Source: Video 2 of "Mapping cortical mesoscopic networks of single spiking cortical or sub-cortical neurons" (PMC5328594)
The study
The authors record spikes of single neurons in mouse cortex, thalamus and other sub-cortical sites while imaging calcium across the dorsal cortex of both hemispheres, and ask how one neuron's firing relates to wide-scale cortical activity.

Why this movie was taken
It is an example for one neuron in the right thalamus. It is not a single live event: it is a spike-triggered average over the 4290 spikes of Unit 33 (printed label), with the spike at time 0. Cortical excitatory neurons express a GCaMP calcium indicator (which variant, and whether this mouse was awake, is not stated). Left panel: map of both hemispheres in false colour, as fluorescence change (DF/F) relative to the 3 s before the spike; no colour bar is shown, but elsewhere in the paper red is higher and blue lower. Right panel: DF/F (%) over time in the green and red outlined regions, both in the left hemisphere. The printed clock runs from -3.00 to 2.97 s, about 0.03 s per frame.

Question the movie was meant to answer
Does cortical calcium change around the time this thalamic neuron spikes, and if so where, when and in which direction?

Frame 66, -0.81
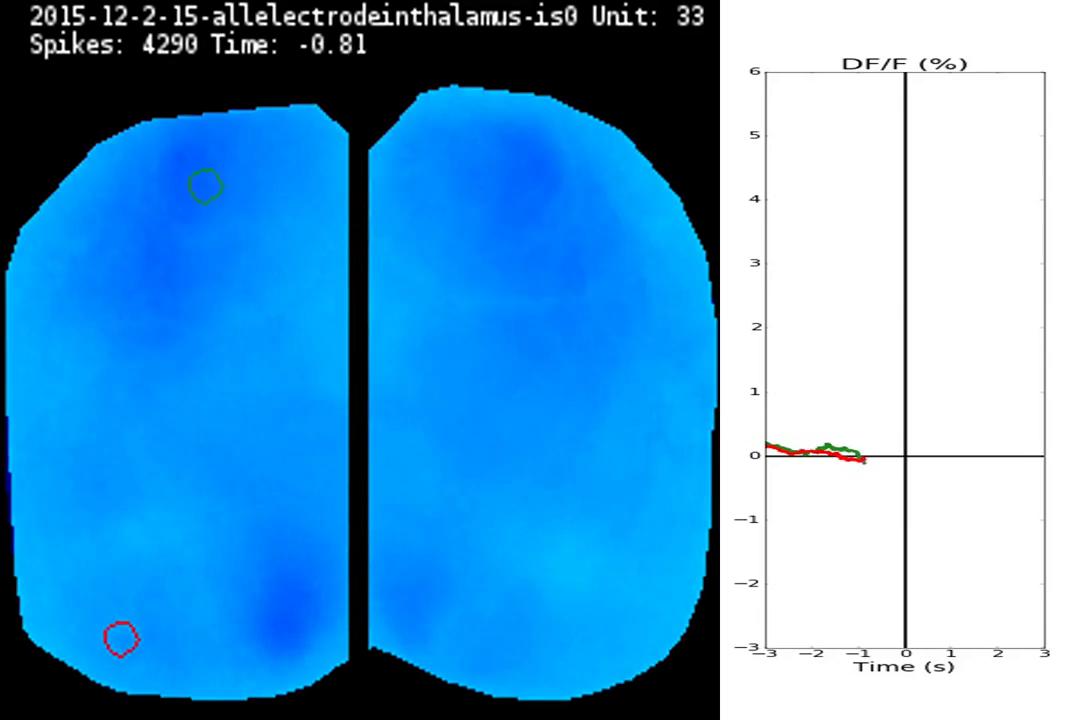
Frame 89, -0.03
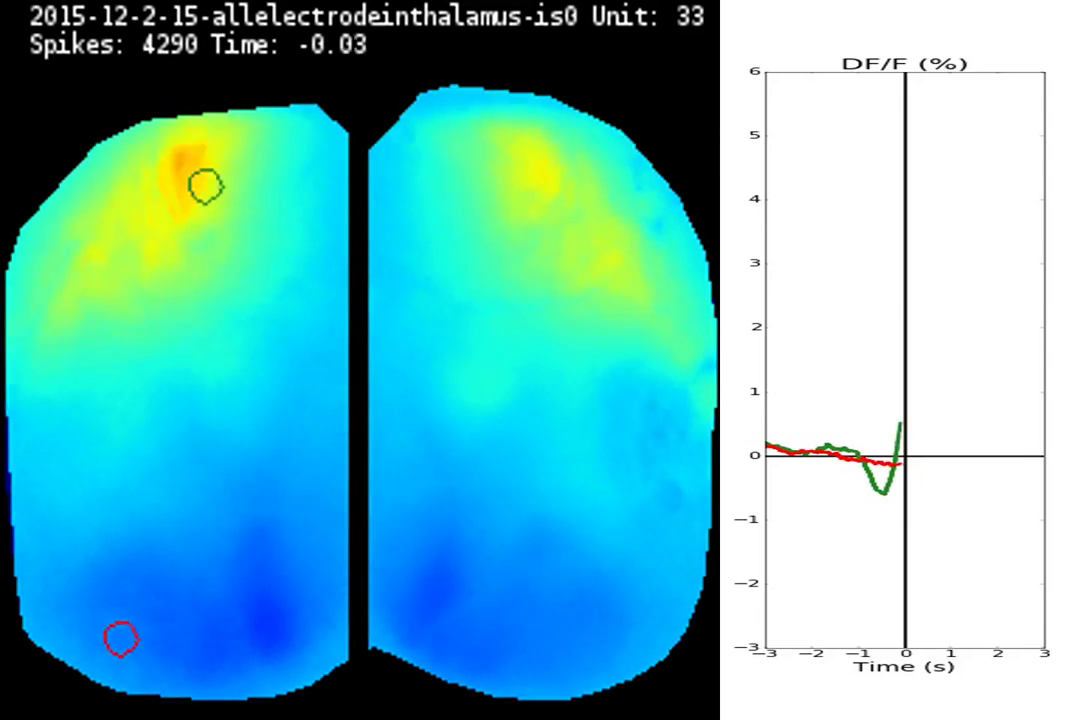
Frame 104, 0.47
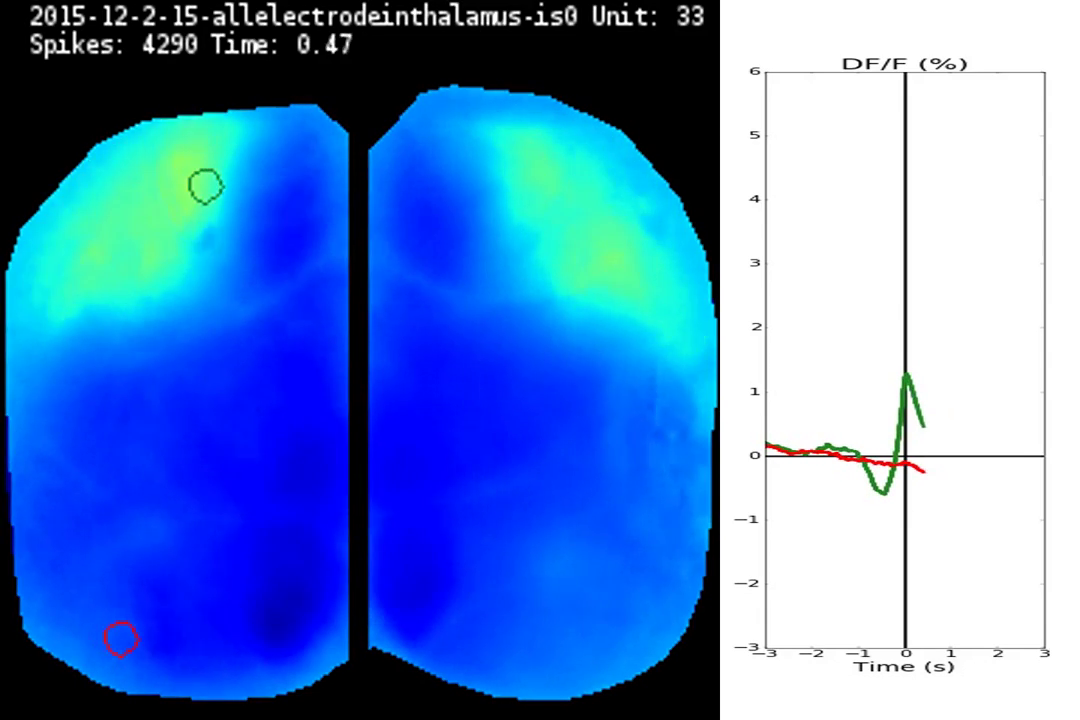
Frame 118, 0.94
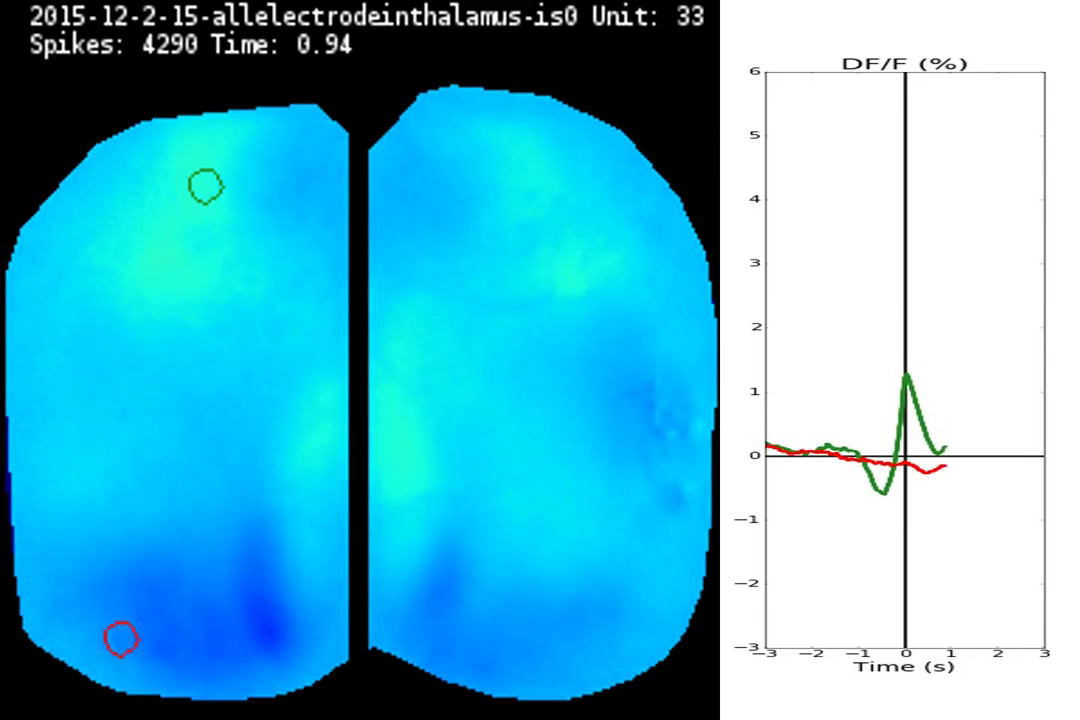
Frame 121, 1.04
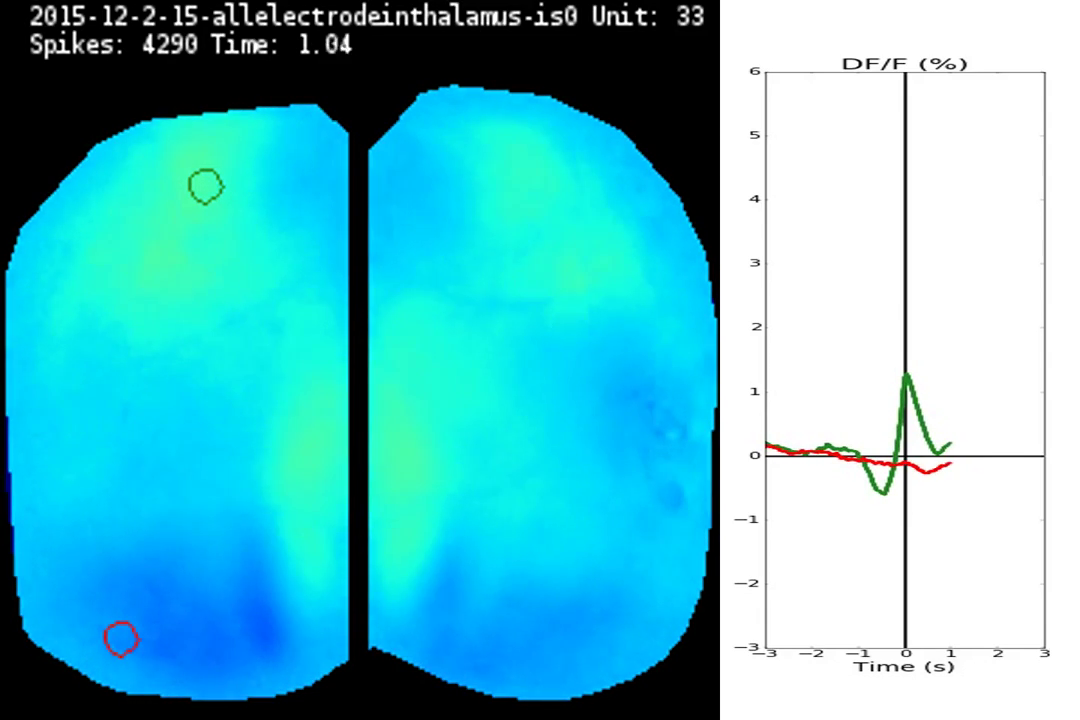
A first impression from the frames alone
A deep bilateral trough precedes the thalamic spike, and cortex rebounds before time 0. Seen: anterolateral calcium falls to about -0.6% near -0.45 s, passes half its rise about 0.1 s before the spike, and peaks near 1.3% at about 0.07 s. Known: GCaMP lags firing, and hyperpolarised thalamic relay cells can fire rebound bursts. Inference: this neuron may fire preferentially when cortex leaves a quiet state, so it would mark an off-to-on transition and not only a high-activity state. There is no matching undershoot after the peak (minimum about 0.05%), which argues against a simple symmetric filter artefact. Slower state cycles or clustered spikes could give the same average.

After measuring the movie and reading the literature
Cortex dips, then surges, around thalamic spikes
In the average for this one thalamic neuron, front-side cortex on both sides of the mouse brain is quieter about half a second before the neuron fires and is already rising when it does; the authors report this dip themselves, and their own split of the spikes does not show that silence of this neuron makes it deeper.

What could not be tested comes first. Jittered spike times, unfiltered data, single-trial trough depth and corrections for movement or blood volume all need raw data that were not available. The cause is therefore inferred, from one neuron.

The observation holds. In the outlined left frontal region, average calcium falls to -0.58% about half a second before the spike, against a baseline scatter of 0.04% in the averaged trace, then climbs to about 1.2% at 0.08 s. Colours converted to values give the same course in all 4 frontal and anterolateral regions measured, two per hemisphere, with half the rise passed 0.07-0.10 s before the spike. Trough and peak cover the same ground with opposite sign; visual cortex hardly moves.

Among the three thalamic movies, 2 of 3 show trough then peak, in different regions and at different lags; the third simply keeps declining. The one cortical movie has no distinct trough. But two cortical cells in Figure 6-figure supplement 1 appear to dip slightly before their peaks, so the dip is not shown to be special to thalamus.

One of the reader's arguments needs correcting. After the peak there is a local minimum at the same lag as the trough, sitting on a higher level, and midline and posterior cortex do fall below baseline then. The curve resembles a damped cycle plus an upward shift, so asymmetry is poor evidence against filtering.

The paper reports the finding: the Video 2 caption names a transient pre-spiking depression followed by activation, and Figure 6B cell #4 appears to be the same cell. Figure 6-figure supplement 3 contains part of the test the reader proposed. Spikes after more than half a second of silence still follow a trough, but a shallower and later one, about -0.43% at -0.2 s against -0.65% at -0.43 s (by eye). Two thalamic cells in another supplement show nearly the same trough in every spiking mode (2 of 2), though in one of them first spikes have a slightly deeper one.

My reading is that this neuron fires around a frontal network's rise from quiet to active, about 55% likely. Against it, correcting for indicator decay places peak activity 0.04-0.11 s before the spike, which a plain high-activity coupling also fits. For this cell, the first-spike average does not support longer silence giving a deeper trough.

Thalamic firing at the start of cortical active states is already known, and the authors describe cycles of cortical inhibition and excitation. The finding is real and already in the source paper.

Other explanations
1. Plain high-activity coupling: the neuron fires with the active phase, and the trough is only the quiet side of an oscillating cortex (about 25%). For: estimated activity maximum at -0.04 to -0.11 s and symmetric side dips. Against: the trough is deeper than the post-peak minimum, and a trough remains for first spikes.
2. Rebound burst, longer silence giving a deeper preceding trough (about 10% as the main cause). For: known thalamic physiology; in one of two other thalamic cells (Figure 6-figure supplement 1D) first spikes have a slightly deeper trough than all spikes, by eye. Against: for this cell, after >500 ms silence the trough is shallower, and in both cells of that supplement all four spiking modes, tonic included, show nearly the same trough (2 of 2). No membrane potential was recorded.
3. Clustered spikes or train autocorrelation alone (about 5%). For: timing and depth change when only first spikes are used. Against: a trough remains (by eye, no error bars).
4. Filtering, baseline or blood volume (about 5% together). For: the -3 to 0 s baseline forces the pre-spike mean to zero (measured -0.01%); vessel-like texture lies in the trough and peak; no correction is stated for this recording. Against: regional, differing in lag among movies; no temporal band-pass of fluorescence was found in the passages read (Methods not read to the end); the authors put blood volume under one tenth of the peak in other recordings.
5. Movement such as facial or forelimb twitches engaging frontal cortex: untested for this cell; the authors' quiet-period peaks were unchanged in 31 cells (caption; figure not opened).

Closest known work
Nearest: PMC5328594 (source; opened): same cell, same trough and peak, and the spike split. Left as new: only the uncommented shift of the first-spike trough, in one cell.
PMC3173871 (passages opened): review; low-threshold bursts mark the start of thalamic UP states and can precede cortical UP states by 20-50 ms. Same: thalamic firing at the quiet-to-active transition. Differs: intracellular/EEG slow oscillation in sleep or anaesthesia, no bilateral map.
PMC6509281 (passages opened): in anaesthetised mice, VPM activity in down states is associated with longer down states, while higher thalamic firing is proposed to promote the change to up. Differs: barrel cortex LFP and VPM multi-unit.
PMC10645427 (passages opened): later spike-triggered cortical maps from thalamic and other neurons with haemodynamic correction; I saw no statement about a pre-spike trough in those passages.
PMC5458505, PMC9445182 (search only, not opened): thalamocortical order around down and up states in sleeping humans.

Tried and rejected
Colour clipping and a trace-clock offset as sources of the timing: too small. Global dimming: median brain change only -0.15%, against -0.37 to -0.56% in the region. 'No undershoot': a one-exponential correction for indicator decay (0.15-0.6 s) brings out a post-peak dip (-0.03 to -0.83%) whose size depends on the assumed decay, so the lack of an undershoot is not strong evidence. 'Absent for cortical neurons': true of Video 1 only; by eye, the two cortical cells in Figure 6-figure supplement 1A,B show small dips before their peaks, so the dip is not shown to be special to thalamus. Jitter test: not possible, no source data in the sandbox. Author response image 5: the displayed picture was a covariance analysis and did not match its caption, so it was not used.

